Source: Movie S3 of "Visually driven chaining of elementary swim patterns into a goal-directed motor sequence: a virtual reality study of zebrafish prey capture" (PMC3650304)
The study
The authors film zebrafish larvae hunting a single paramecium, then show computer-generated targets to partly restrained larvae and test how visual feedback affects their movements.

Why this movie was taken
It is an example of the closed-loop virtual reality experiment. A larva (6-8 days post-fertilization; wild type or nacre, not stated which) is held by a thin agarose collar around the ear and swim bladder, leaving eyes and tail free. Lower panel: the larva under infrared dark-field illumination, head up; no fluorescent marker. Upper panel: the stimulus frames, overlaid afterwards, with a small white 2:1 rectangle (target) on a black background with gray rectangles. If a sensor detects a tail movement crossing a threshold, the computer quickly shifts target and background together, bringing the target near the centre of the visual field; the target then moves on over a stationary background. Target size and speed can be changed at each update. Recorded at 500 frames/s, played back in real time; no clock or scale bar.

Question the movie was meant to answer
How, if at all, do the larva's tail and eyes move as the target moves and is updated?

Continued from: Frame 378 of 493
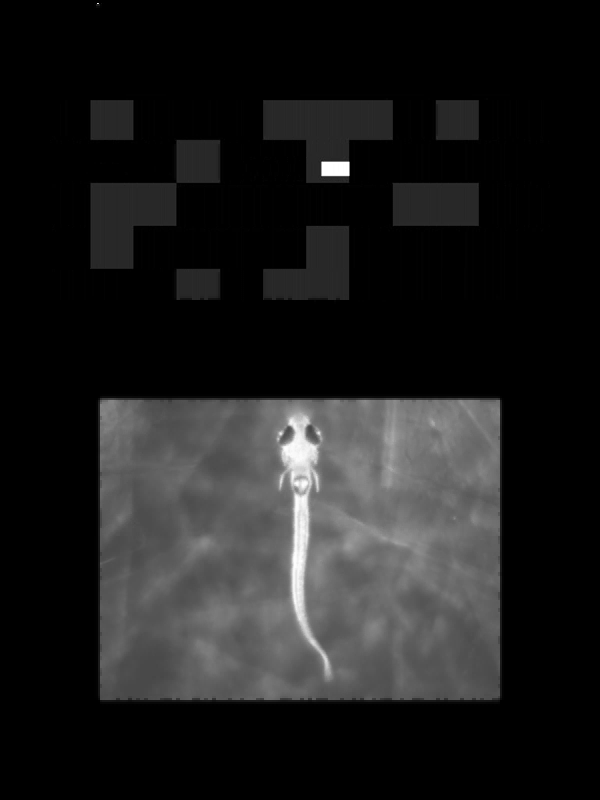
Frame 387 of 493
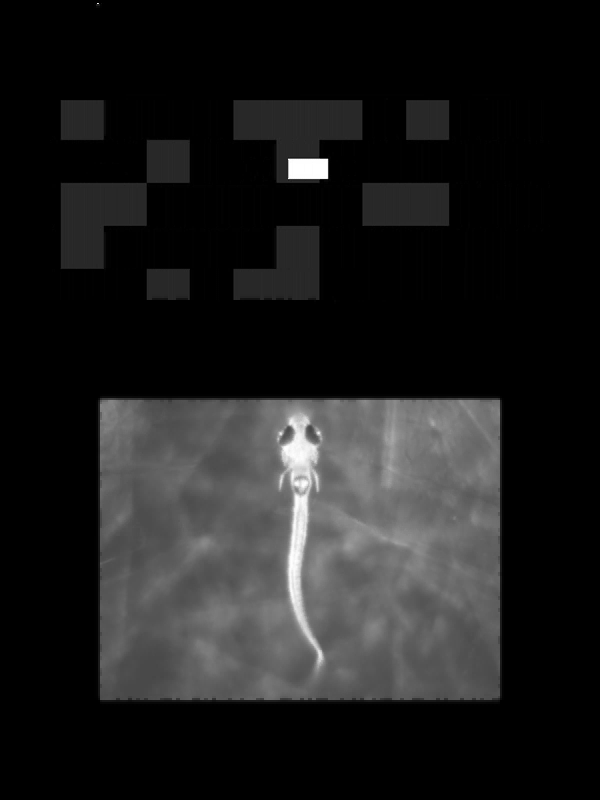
The larva develops its fourth bend into a full bout of repeated J-shaped hooks toward the target, with return strokes that cross the body axis from the first cycle. The first bend gathers into a tight caudal hook. The tail then recoils: the mid-trunk bows toward the target side and the tip swings clearly past the body axis to the other side. A second, similar hook follows, and after another counter-swing of about the same size a third bend begins with its tip trailing. Excursions remain larger toward the target, so descending drive is probably still lateralized. Opposite-side muscle contraction or elastic rebound probably adds the return.

The scene holds still through the first hook and the first counter-swing, so that return stroke cannot be a response to this update. The target then enlarges and sweeps inward with the background, ending just off the midline on the same side, while both eyes keep their nasal angle.

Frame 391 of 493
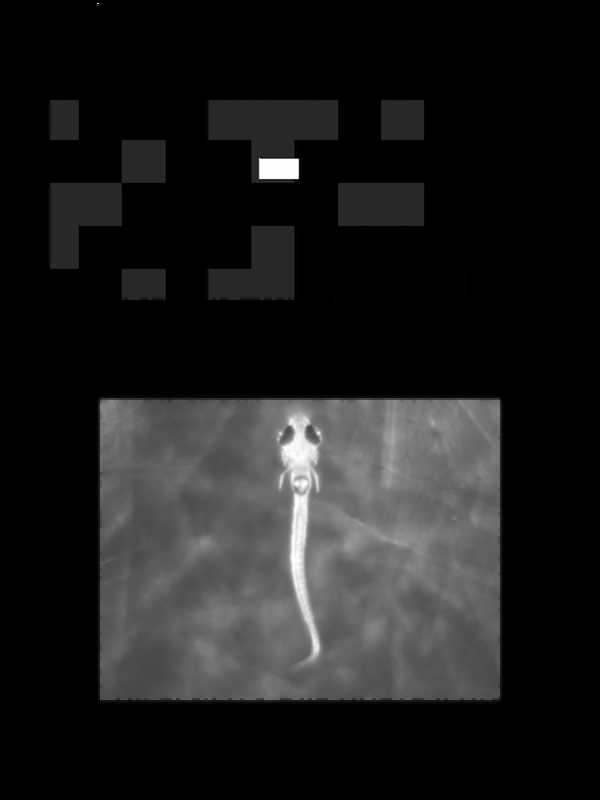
The larva extends its fourth bout with a more alternating rhythm, though the larger bends still point to the side where the target began. The third bend gathers into a caudal hook on that side. The tail then recoils: the trunk bows that way while the tip crosses the body axis to the opposite side and swings farther out than in the two cycles before, until the caudal half sweeps back with its tip trailing strongly. Because this counter-swing grows instead of simply decaying to straight, opposite-side motor neurons probably contribute, as in forward swimming of free larvae. Elastic rebound and drag remain alternatives.

The ongoing sweep carries the target across the midline, yet the newest bend still begins toward the side it left. Again, the original lateralized command probably outlasts the update. The more balanced rhythm could reflect fading turn drive or an approach-like swim to a now central prey; timing cannot separate these. Both eyes stay angled nasally, consistent with continued hunting.

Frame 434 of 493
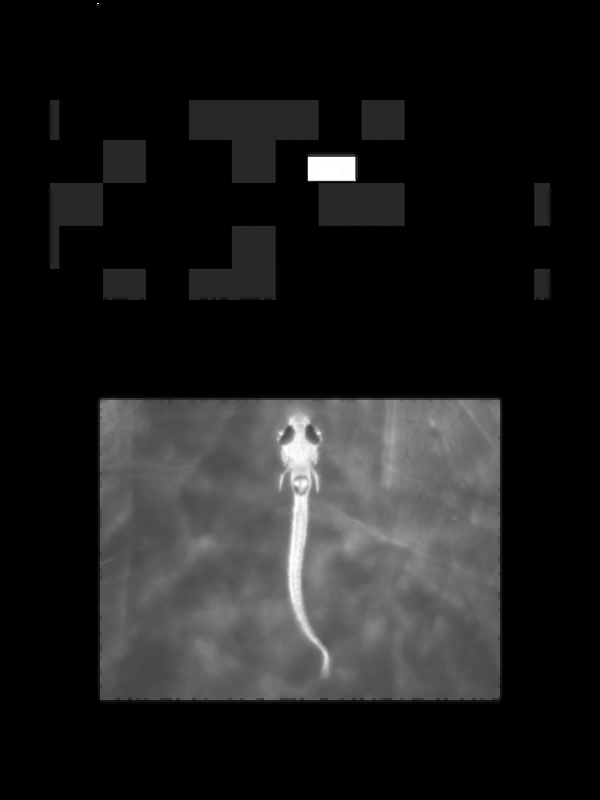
The larva ends its fourth bout, rests briefly, and launches a fifth turn toward the same side. It first adds two more hooks toward that side, with a return stroke well past the body axis between them, then its tail settles nearly straight with a slight lean that way, so rhythmic spinal drive has probably stopped. The target meanwhile drifts back across the midline over a still background. The mid-trunk then bows away and the caudal half swings toward the target, gathering into a full first hook; after a counter-swing just past the axis, a second bend is under way by the end, its tip trailing as before.

This pause, about 0.15 s, is the shortest so far, continuing a steady shortening from one rest to the next, although the target is again only modestly lateral. The target has grown and moved faster with successive updates, so stronger tectal responses might bring the turn command to threshold sooner; accumulated hunting drive is another possibility. The whole first hook came before the scene moved; the target has only just enlarged and the background begun to shift, so this turn too was launched without feedback and then triggered its update. Both eyes stay angled nasally, consistent with sustained pursuit.

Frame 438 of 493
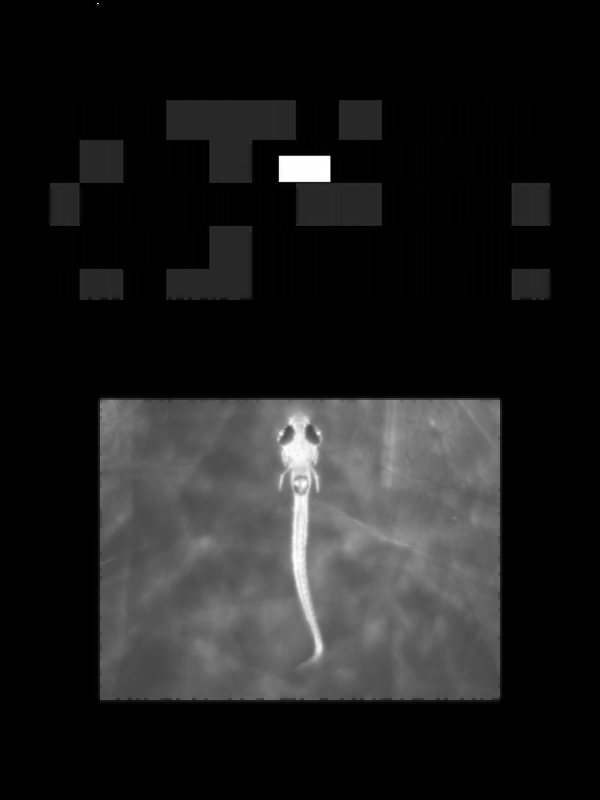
The larva carries its fifth turn through its second hook and a full return stroke, then starts the next bend toward the target, so this bout resembles the fourth more than the strictly one-sided first. The caudal tail gathers into a sharp hook on the target side. It then opens as the mid-trunk bows toward that side and the tip swings past the body axis to the opposite side, before the caudal half sweeps back with its tip trailing. The hook's excursion is about twice that of the counter-swing, so descending drive probably still favours the target side. Opposite-side motor neurons may be adding an alternating beat, although rebound and drag remain alternatives.

The counter-swing appears while the target is still slightly on its original side, so the target crossing the midline did not cause it. Target and background sweep inward together, leaving the enlarged target almost central, while both eyes hold their nasal angle, consistent with continued pursuit.

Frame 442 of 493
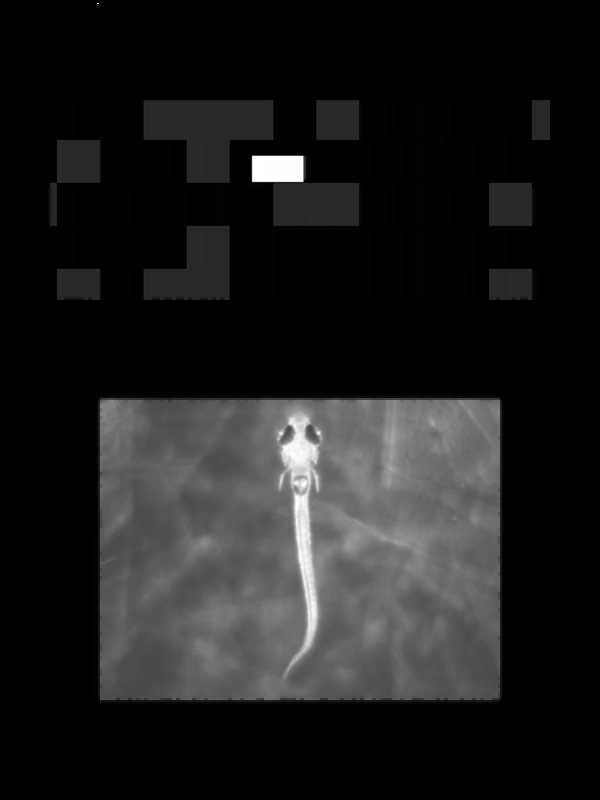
The larva completes another cycle of its fifth bout, hooking once more toward the target's original side and then returning across the midline. From the earlier tip-trailing pose, its mid-trunk bows away and the caudal half swings out, gathering into a hook. The tail then nearly straightens, and the caudal trunk bows toward the original side while the tip sweeps clearly past the body axis to the other. Because the larva repeats this return stroke at a regular interval of about 30 ms, opposite-side motor neurons more likely contribute a rhythmic beat than elastic rebound alone. The hook still reaches farther than the return, so turn drive probably remains lateralized.

The target crosses the midline during this cycle as the whole scene sweeps on, yet the hook points to the side it is leaving, so the larva is again probably finishing a command set before the update. Both eyes hold their nasal angle, consistent with continued hunting.

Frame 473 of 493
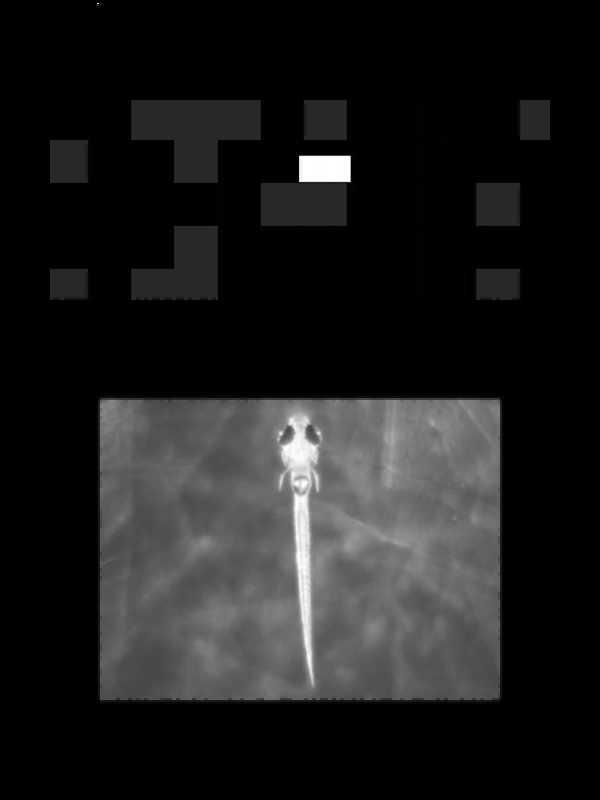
The larva winds down its fifth bout and returns to watchful rest as the target again crosses in front of it. The tail first throws two more hooks toward the turn side, almost as large as those before, with return strokes past the body axis that shrink from one to the next. A weak caudal curl toward the turn side ends the series about 0.18 s after the bout began, and the tail settles nearly straight, then leans slowly that way. Descending drive has probably ceased, so spinal rhythm stops within a cycle while drag and tissue elasticity damp what remains.

The sweep finishes early, while these hooks are still running, and the background then stays still as the target drifts past the midline onto the side that evoked the last four turns. No new bend follows, even though the target is enlarged and as lateral as at the start of this bout, so target size and position alone do not immediately trigger a turn; a refractory interval or accumulating visual evidence remains plausible, since the rest so far is shorter than the previous one. Both eyes stay angled nasally, so hunting engagement probably outlasts this bout too.

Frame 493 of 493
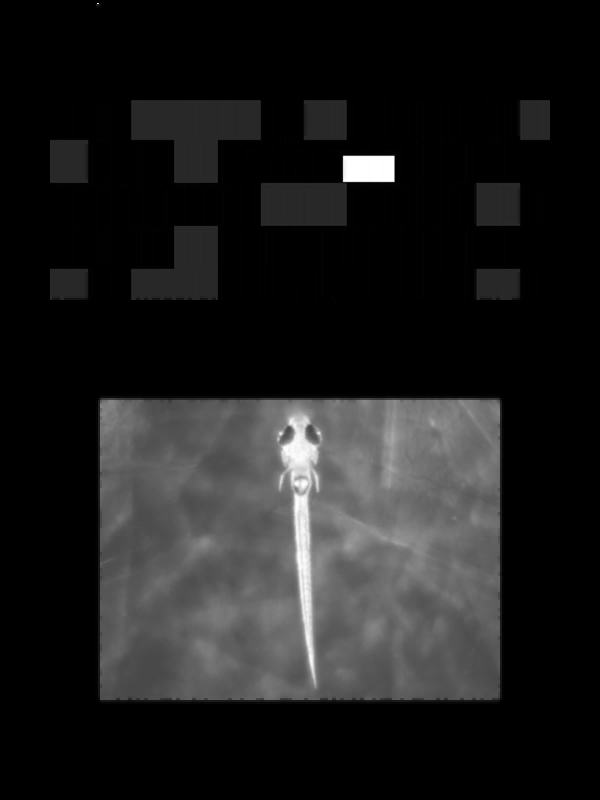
The larva stays in watchful rest through the end of the movie, withholding a sixth turn while the target drifts farther onto the side that drew the last four. Its tail keeps the slight lean toward that side, with the tip creeping at most marginally farther. That is much too small and slow for a swimming bend, and perhaps reflects weak tonic muscle activity or slow recovery. The background stays fixed, as expected without a threshold-crossing tail movement.

The target keeps its size and moves steadily outward, so the eye on that side and the opposite tectum probably still receive a strong signal. This rest has now lasted more than 0.2 s, longer than the one before the fifth turn, and the target lies farther out than when the third, fourth and fifth turns began. A fixed refractory interval or a too central target therefore does not easily explain the silence. Motivation may be waning, or the target, now about five times its first width, may be outgrowing the larva's preferred prey; in other restrained larvae, hunting falls sharply as a dot grows from 3° to 10° (PMC4281881). The silence also weakens my suggestion that target enlargement by itself shortens the pauses.

Both eyes remain angled nasally, with no outward rotation of the kind that ends a hunt in other larvae (PMC7618497), so the larva probably has not abandoned this one; the recording ends before another turn or any evident capture strike.

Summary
A zebrafish larva hunts by converting small-object motion into eye convergence and tail bends toward the prey. Work in other larvae places this conversion in retina, tectum, hindbrain and spinal cord; none of these is imaged here. Held by the agarose collar, the larva starts at rest, its gaze biased toward the target's side but its eyes not converged (frame 1). By frame 37 it makes a J-shaped hook toward the lateral target while both eyes rotate that way. Six hooks follow one another until about frame 64, while the display simulates the turn; the tail then rests until frame 208. The target crosses the midline, and the larva mirrors its turn to the new side (by frame 219), now with a strong convergence that persists to the end. Three more bouts go to that side, seen by frames 312, 378 and 434, each a train of five to seven bends about 30 ms apart followed by rest while the target drifts back. The target enlarges with each update, simulating approach. From the third bout on, return strokes cross the body axis. The larva is resting, eyes still converged, from about frame 457 to frame 493, with no evident capture strike.

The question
The movie answers the descriptive question clearly. The larva bends its caudal tail toward the target's side in repeated hooks, and the side reverses when the target does (frames 37 and 219). Each bout is followed by a scene update and then rest (frames 208, 299, 473). The eyes turn conjugately toward the target at the first bout, adding only modest convergence; at the second they converge fully, to nearly 60° between them, and hold this through later updates and pauses. Smooth tracking was at most a few degrees. The effect of feedback is answered only partly. The first bend of all five bouts began over a still scene, about 40 to 55 ms before the update, and hunting continued after updates. Every bout ended within about 165 ms of its update's start, less than the 220 ms sensory delay used in a model of optomotor swimming (PMC8602262), so feedback more plausibly acts on the next bout than the current one. One larva without an open-loop comparison cannot show that feedback sustained the hunt.

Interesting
First, the eyes moved in two different ways. At the first bout they made a mainly conjugate shift toward the target (frame 37). At the second, one eye swung nasally just before the tail moved, while the other turned temporally and then back (frames 208 to 219), like the biphasic convergent saccade described in hunting larvae (PMC7618497). The larva may have oriented before it fully committed to hunting. I am sure of the sequence, less of its meaning. Measuring both eye angles at 500 frames/s across many target positions would test it.

Second, the tail kept hooking toward the original side after the target crossed the midline (frames 229, 316, 391, 442). The bout may run on a command set before the update. The observation is firm, the cause uncertain. Delaying, reversing or omitting the update mid-bout would show whether vision alters later bends.

Third, the bouts became less one-sided and the rests shorter. Return strokes stayed within the resting line in the first bout, barely passed it in the second and crossed the body axis from the third on, largest in the fourth (frames 312, 387, 391, 438). The four rests between bouts fell from about 0.86 to 0.38, 0.26 and 0.15 s, but the last rest broke this trend. Each turn also began with the target less lateral, so weaker steering may simply match less eccentric prey. The trends are clear, but target size, speed, eccentricity and bout order change together. Randomizing these while recording motor nerves on both sides would separate neural drive from rebound.

